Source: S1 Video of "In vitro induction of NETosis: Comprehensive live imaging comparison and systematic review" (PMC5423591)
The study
The authors add various candidate stimuli to neutrophils isolated from the blood of healthy human donors and film them under the same conditions, to test whether each one makes the cells release their DNA as neutrophil extracellular traps (NETs).

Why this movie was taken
It shows neutrophils given PMA, a plant-derived activator of protein kinase C. The dose in this movie is not stated (50 and 250 ng/ml were used in the study). Cells lie on gelatin-coated glass in culture medium. Blue: Hoechst, a DNA dye that enters cells with an intact membrane. Red: propidium iodide (PI), a DNA dye that is kept out by an intact membrane and is used here for extracellular DNA. Single panel, confocal, 20x lens, one field; 18 frames, apparently 15 min apart; the printed clock (read as h:min) runs from 00:00 to 04:15. The methods describe an image before the stimulus (t = 0), probably the first frame. Scale bar 10 µm.

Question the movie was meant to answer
Do the neutrophils' nuclei and their blue and red DNA staining change after PMA is added, and if so how, when and in how many cells?

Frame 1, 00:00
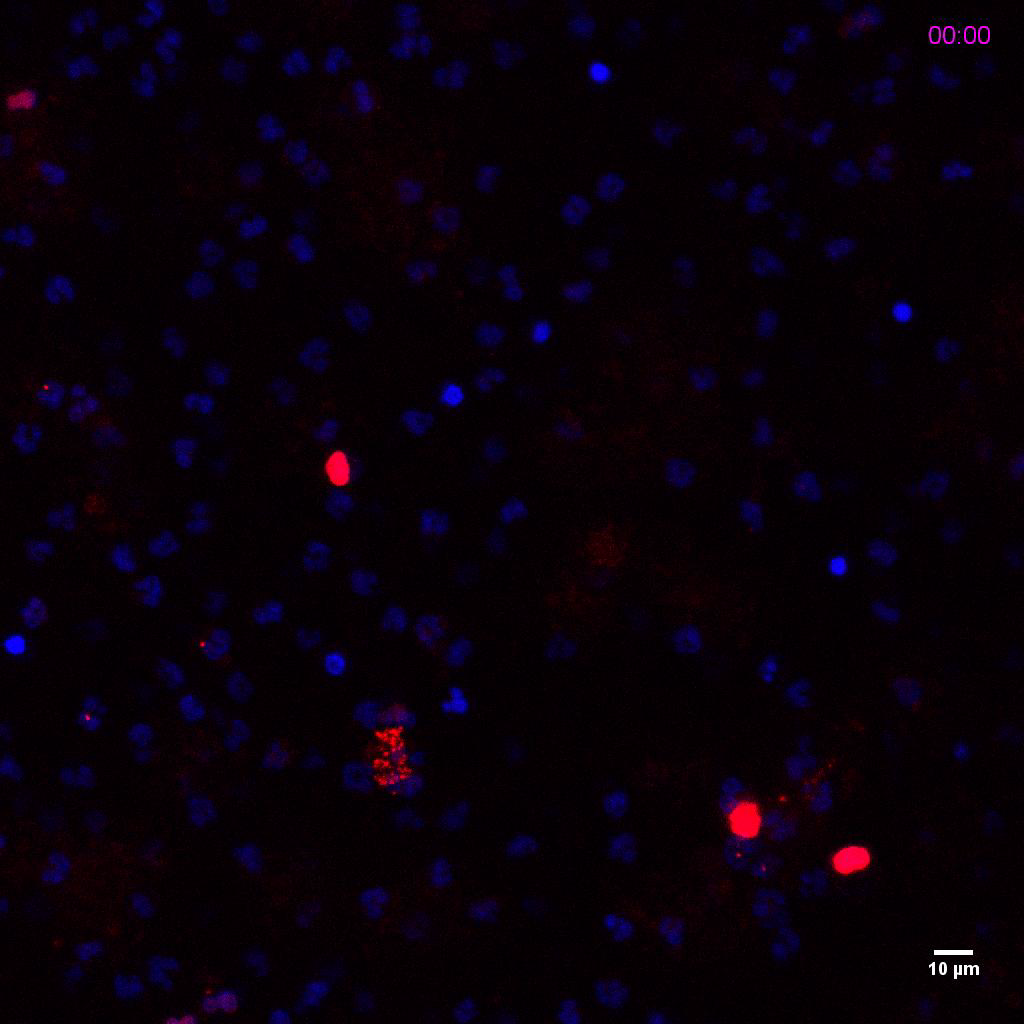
These are human neutrophils, short-lived blood cells whose chromatin is tightly packed into a nucleus of several linked lobes. They normally kill microbes by engulfing them and by releasing granule proteases and oxidants. They can also expel their chromatin as a DNA mesh, the NET. PMA bypasses surface receptors and activates protein kinase C directly. In other work this switches on NADPH oxidase, and the oxidants help granule elastase and myeloperoxidase reach the nucleus and loosen the chromatin. The lobes then merge and swell, and the nuclear envelope and plasma membrane finally rupture, usually over a few hours. The experiment asks whether that happens here: Hoechst follows the nuclei, and PI marks DNA once it is exposed.

At 00:00, probably before PMA, the population is essentially resting. Most nuclei are small, dimly Hoechst-stained and lobed or ring-shaped, and they exclude PI, so their membranes are intact. A handful are round, compact and Hoechst-bright, perhaps apoptotic neutrophils or contaminating lymphocytes. Three bodies stain intensely with PI and are probably cells already dead from isolation. A granular PI-positive patch among several intact nuclei may be debris or DNA from a broken cell. This small background must not be counted as a response to PMA.

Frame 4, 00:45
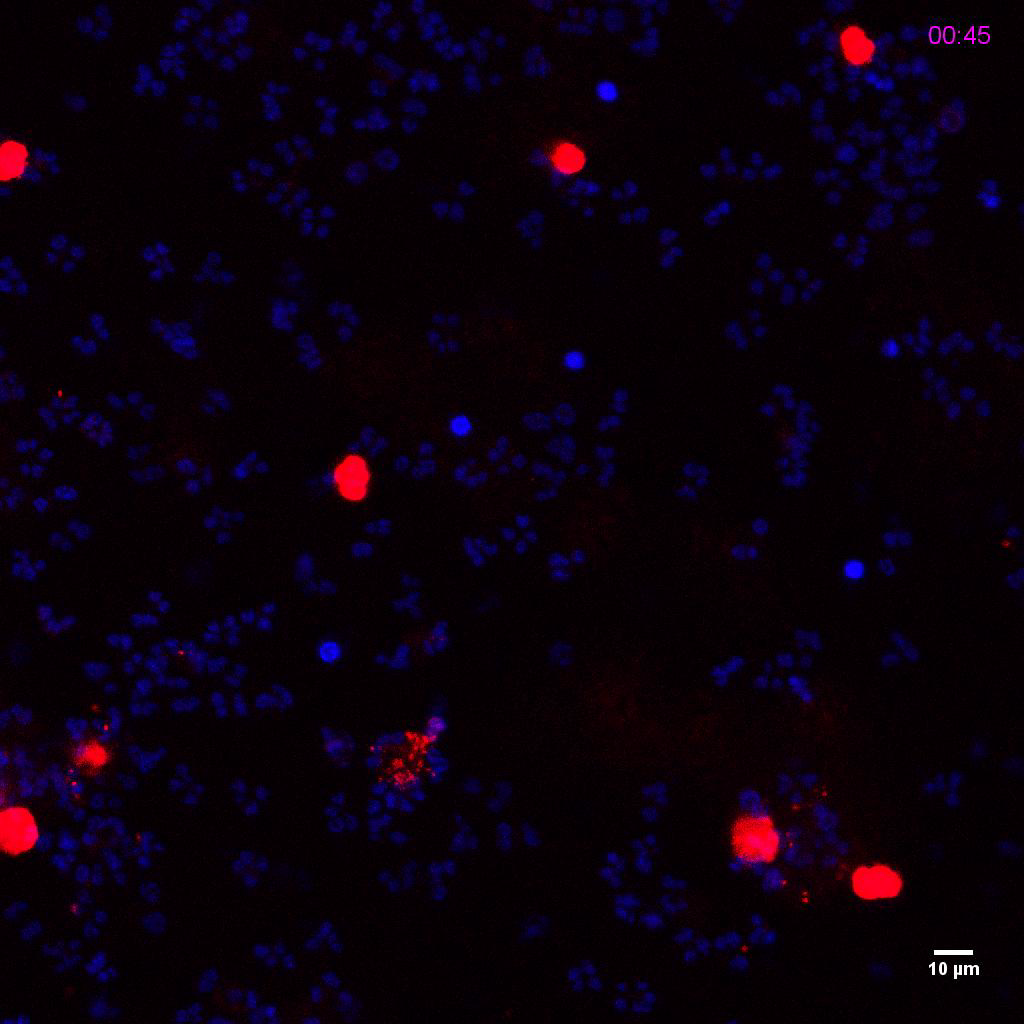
The neutrophils have probably responded to PMA by adhering and flattening, not yet by releasing DNA. Between 00:15 and 00:30 most nuclei change from compact rings or clovers to well-separated small lobes, and they stay that way at 00:45. Spreading on the gelatin would pull the lobes into one plane, though a small focus shift could sharpen them too. PMA-treated human neutrophils elsewhere also adhere and flatten before their chromatin moves (PMC6138659). The cells also gather into clusters. At 00:00 nuclei are about as dense beside the PI-positive bodies as far from them; by 00:30 they are roughly 1.4 times denser within about 20 µm. PKC-driven integrin stickiness could cause clumping, but this pattern also suggests attraction to damaged cells, as in neutrophil swarming in tissue (PMC7372224); no attractant is reported here.

Nearly all of these nuclei still exclude PI, and their lobes have separated rather than merged, so the bulk is not yet in late NETosis. Intensely PI-positive bodies have risen from three to about eight, several by 00:15. That is early for PMA-induced NETs, so these are probably damaged cells losing their membrane barrier or dead cells settling into view. The original three have grown from about 8–9 to 11–13 µm, consistent with chromatin swelling in cells that were already permeable.

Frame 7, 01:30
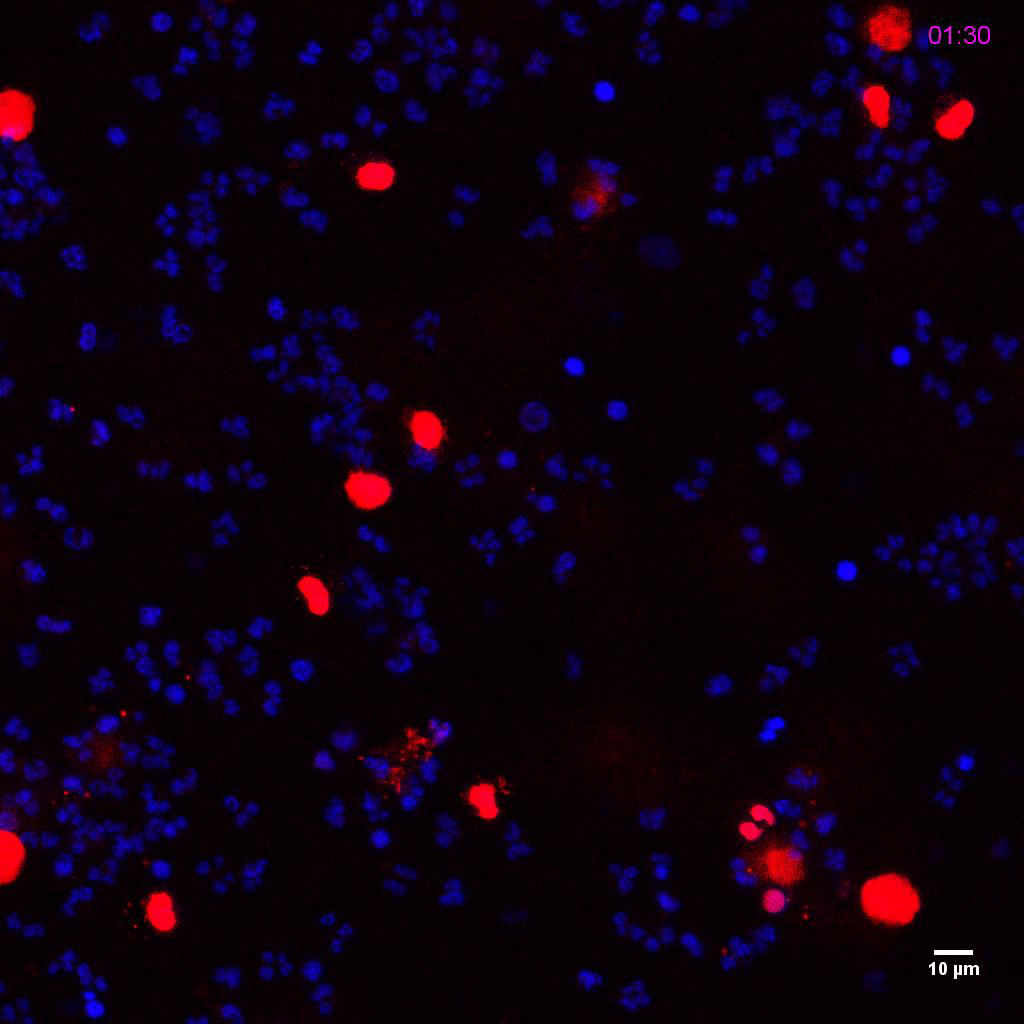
The nuclei of the bulk population are drawing their lobes together, while a minority of neutrophils loses its membrane barrier. Most nuclei still exclude PI, but separate Hoechst-stained pieces fall by about a third and each becomes larger and brighter, as expected if neighbouring lobes merge or press together; dye loading, focus or apoptotic condensation could contribute. In other work lobes stay intact for about an hour of PMA before chromatin expands (PMC6138659). One paler, round nucleus about 9 µm wide, which excludes PI, is the best candidate for early decondensation. The PI-negative cells are still regrouping into clusters, so many probably remain alive and motile.

Bright PI-positive bodies rise from about eight to sixteen, several of them new between 01:15 and 01:30. Some older bodies have swollen, and a few change from compact and bright to broad and faint. That fits chromatin loosening and dispersing, though cells lifting out of focus would look similar. No clear DNA threads are visible.

The route is not uniformly classical NETosis. One newly PI-positive nucleus, in the cluster beside the largest body, still has two separate lobes, so its membrane leaked before its lobes merged.

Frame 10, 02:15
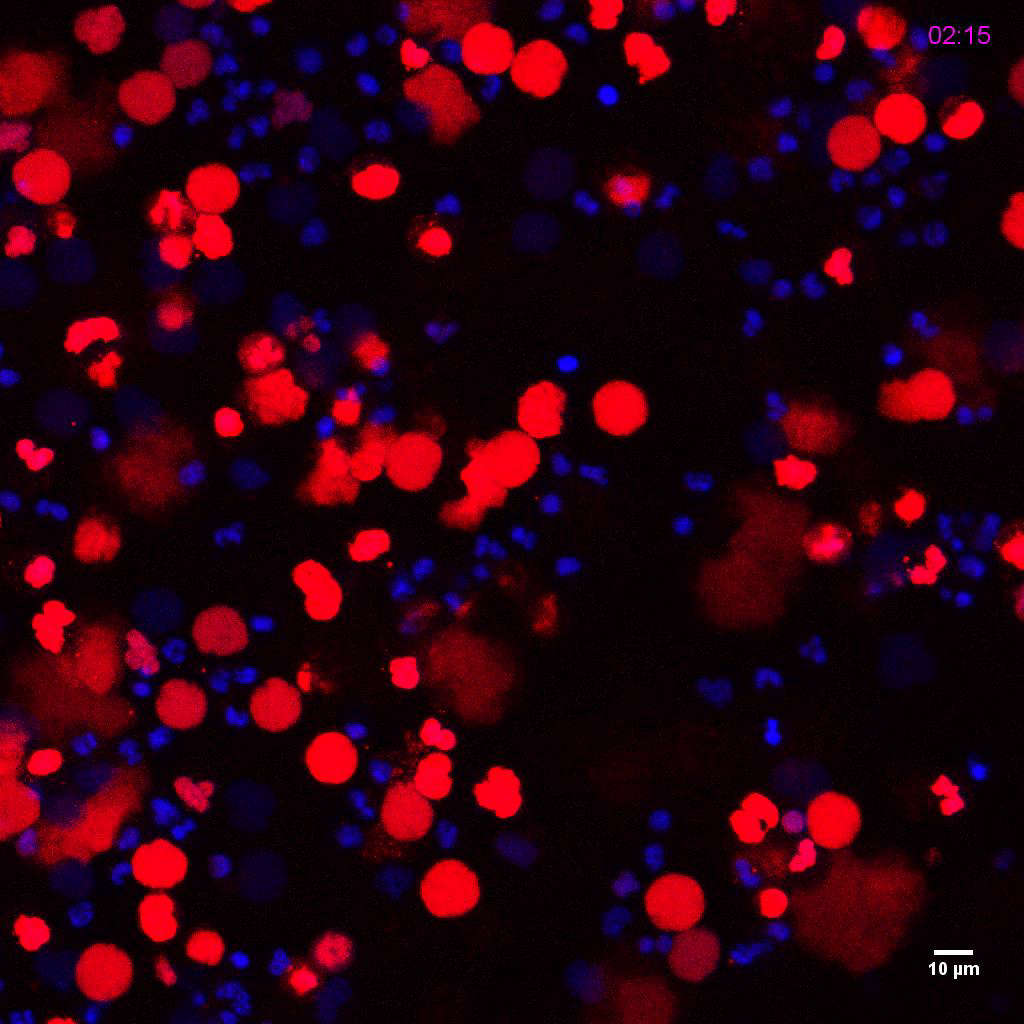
The neutrophil population has now entered mass NETosis. PI-positive bodies change little by 01:45, then rise from about 20 to 50 by 02:00 and nearly 100 by 02:15, probably as PMA-driven chromatin loosening reaches completion in many cells at once.

The stages can now be seen side by side. Pale, smooth discs about 11–13 µm across that exclude PI increase from about three at 01:45 to some thirty: their chromatin has decondensed, probably filling the cell, behind an intact plasma membrane. Many form from a compact nucleus within 15 min. One already pale at 01:30 widens from about 9 to 12 µm by 02:00, then holds that size without admitting PI, so swelling can precede rupture by at least 45 min. Elsewhere, a swollen, partly PI-stained nucleus at 01:45 is fully stained by 02:00. Several compact bodies spread within 15 min into faint clouds up to about 30 µm wide, strong evidence of DNA release, though without resolved threads.

Other nuclei admit PI while still small and lobed, so there the membrane leaked first. Their chromatin can still loosen afterward: one that was lobed and PI-positive at 01:45 is frayed at 02:00 and a smooth disc by 02:15. Many compact, PI-negative nuclei remain, so the response is asynchronous.

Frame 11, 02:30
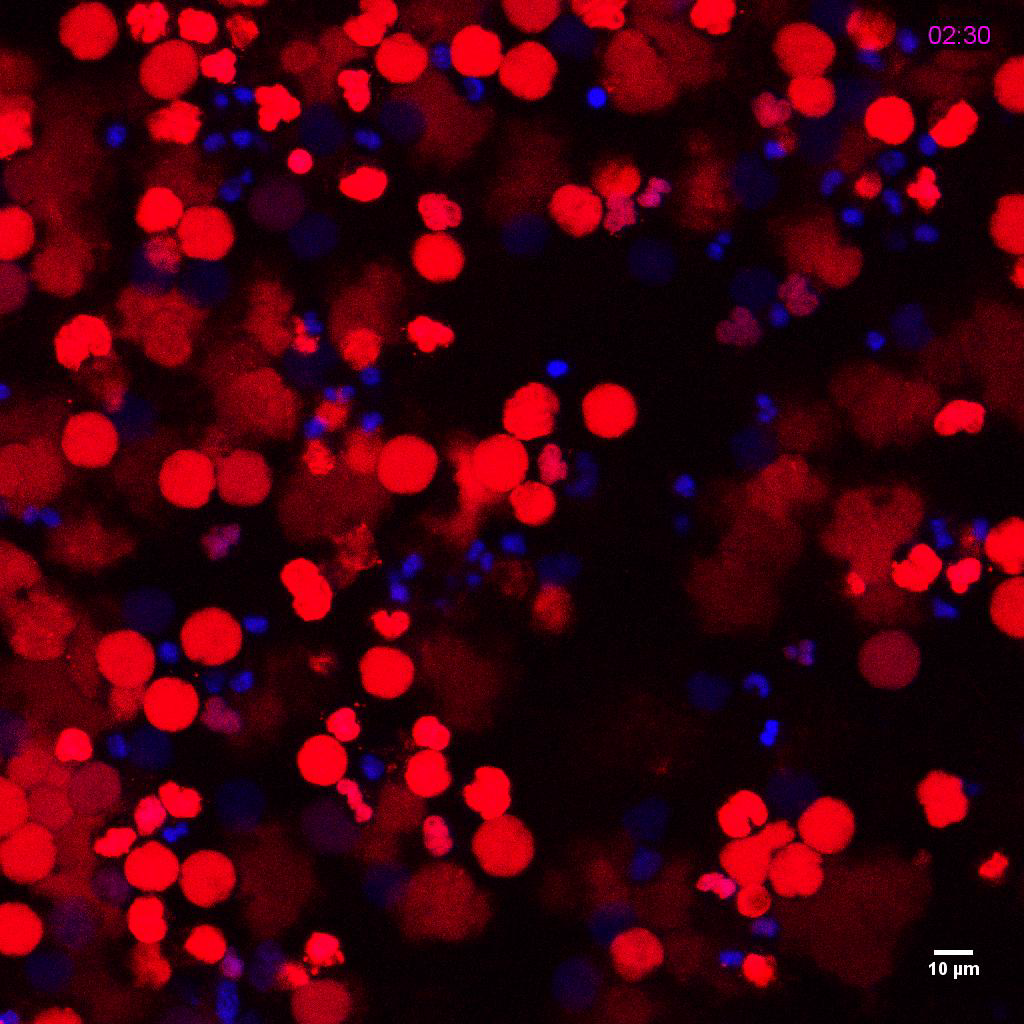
Membrane failure and DNA dispersal are both still spreading, and compact PI-negative nuclei fall by roughly half in 15 min as bright PI-positive bodies and faint clouds multiply. PI-positive haze now covers about a third of the field, twice as much as at 02:15.

Many newly leaky nuclei are still lobed and only partly PI-stained, and some evidently go on swelling: one that was lobed and weakly stained at 02:15 is now a smooth PI-filled disc about 16 µm across. After the membrane leaks the chromatin can thus expand quickly, perhaps because histones already weakened by proteases no longer hold it compact. Several other nuclei pass from compact and PI-negative to PI-filled discs about 14–15 µm across within the interval, too fast to tell whether swelling or leakage came first.

The other order continues too. One pale disc has begun to take up PI while keeping its round outline, though about two dozen others still largely exclude it. The final step varies: one PI-stained disc has faded into haze, while the two beside it stain brighter and stay round. The merging clouds are probably released DNA, still without visible threads.

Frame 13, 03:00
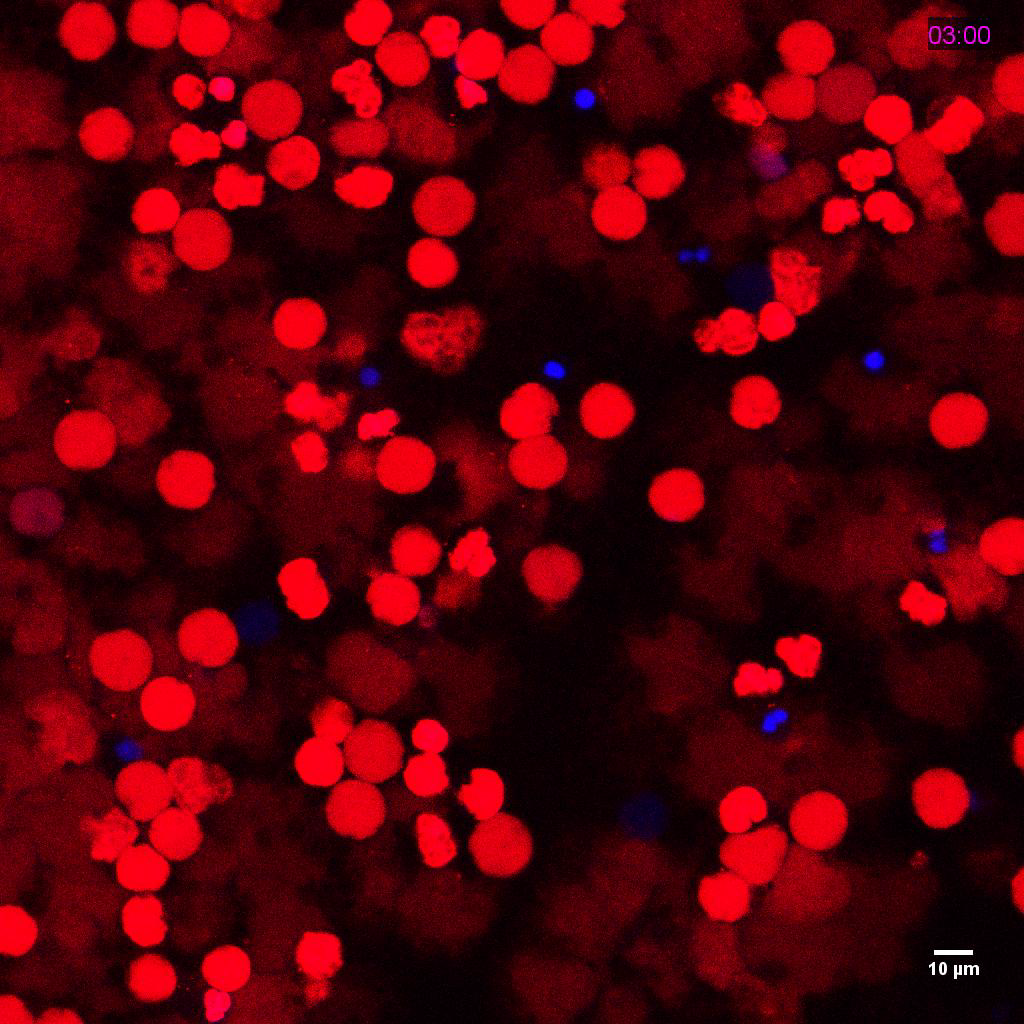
The PMA response is now nearly population-wide: only about a dozen nuclei still largely exclude PI. Roughly eight are compact, and a few of these are round or oval and Hoechst-bright. Such cells have barely changed and may be contaminating lymphocytes, apoptotic cells or slow responders.

How chromatin leaves depends strongly on the route. Of about 28 pale discs that largely excluded PI at 02:30, around three quarters have given way to faint PI-positive haze by 03:00, many within 15 min, as expected if already loosened chromatin spills once the plasma membrane fails. Two still exclude PI and only a few have become bright discs. The disc that was taking up PI at 02:30 also gave way to haze.

Cells that leaked while lobed mostly keep their DNA for longer. One such nucleus, near a clustered pair, has rounded into a smooth disc, while another has frayed into a mottled, mesh-like mass about 20 µm wide. Many bright discs have held their size for 30 min, so PI staining alone does not prove that DNA has been expelled. The haze has spread from about a third to more than half of the field and is more even, probably from dispersing DNA, still without resolved threads.

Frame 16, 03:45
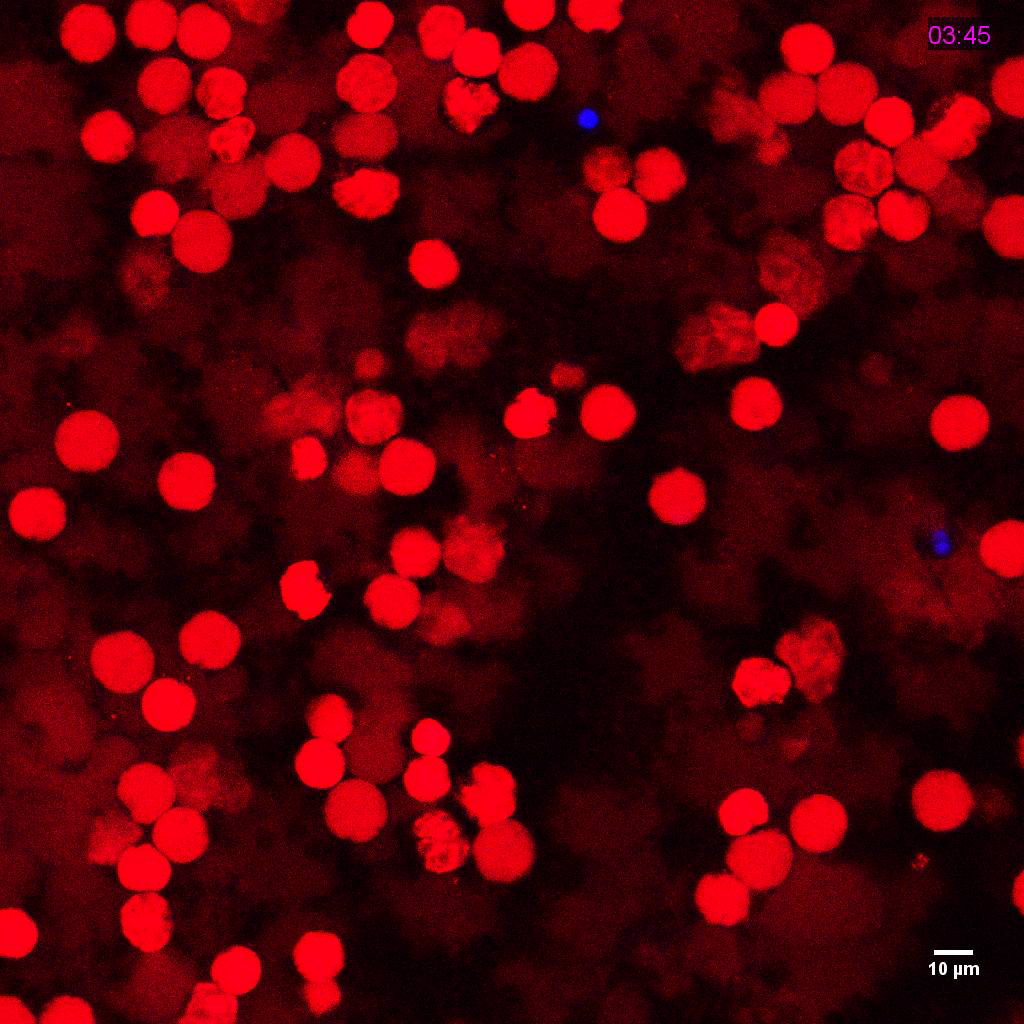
The neutrophil population has almost exhausted its intact cells, so the main activity is now chromatin loosening after membrane failure. Only two nuclei clearly still exclude PI. Two round, Hoechst-bright nuclei that were already present at 00:00 held until 03:30, then gave way to a small, weak PI-positive body and a small faint patch. Neither swelled into a large disc, which favours lymphocytes or apoptotic cells over late neutrophils without settling it.

Many nuclei that leaked while lobed keep swelling. Three neighbours have become mottled discs about 13–15 µm wide; others have frayed into mesh-like masses. In a dead cell this needs no continued signalling: proteases already on the chromatin and its own electrostatic repulsion could probably drive it. In other work, blocking metabolism once swelling has begun hardly slows it (PMC6138659).

The link between route and release holds as a strong tendency. Of the pale discs followed from 02:15, all have now dispersed, and so have nearly all those seen at 02:30, whereas most lasting bright discs come from nuclei that were compact in the last frame before PI entered. There are exceptions: one smooth disc spread into a faint cloud within 15 min, and a partly PI-stained pale disc became bright and stayed round. No threads are resolved.

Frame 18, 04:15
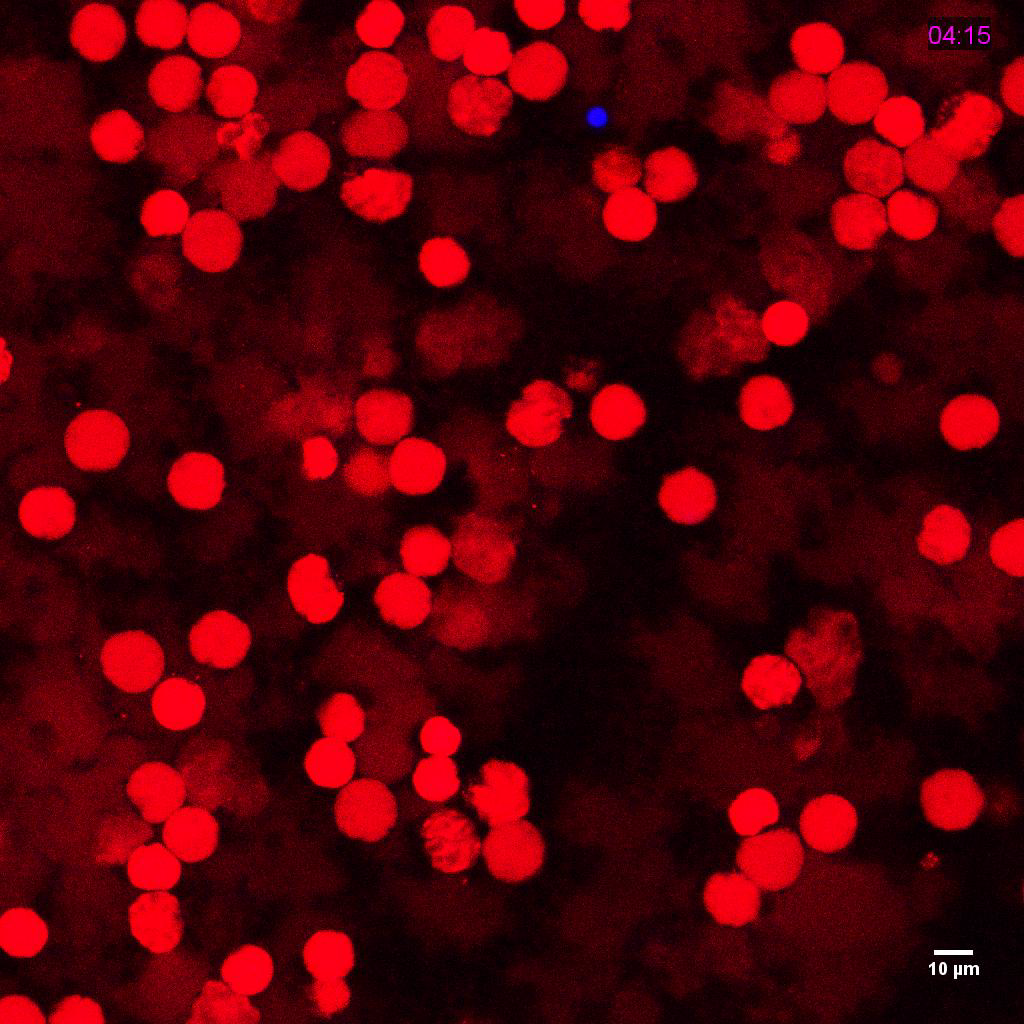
Chromatin loosening is finishing in neutrophils whose membranes have already failed, and only one nucleus still excludes PI. The last lobed holdout shows the leak-first order in a single cell: it excludes PI at 03:45, is PI-positive but still small and lobed at 04:00, and by 04:15 has become a disc about 14 µm across. Its lobes suggest a slow-responding neutrophil. The remaining nucleus is one of the round, Hoechst-bright cells of the first frame; it has stayed about 5 µm wide and almost in place throughout, so it is probably a lymphocyte or an apoptotic cell.

Other notched or lobed nuclei also swell into mottled, rounder masses, most clearly between 04:00 and 04:15, whereas most smooth discs barely change, as if their expansion has reached a limit. Frayed, mesh-like masses dim by roughly 5–15% after 03:45 while the broad haze hardly changes, so their DNA is probably still loosening outward, and bleaching alone is unlikely.

By the end, nearly every nucleus has lost its barrier, most of this between 02:00 and 03:00. Many nuclei decondensed and many dispersed, but without resolved threads the fraction that formed true NETs remains uncertain.

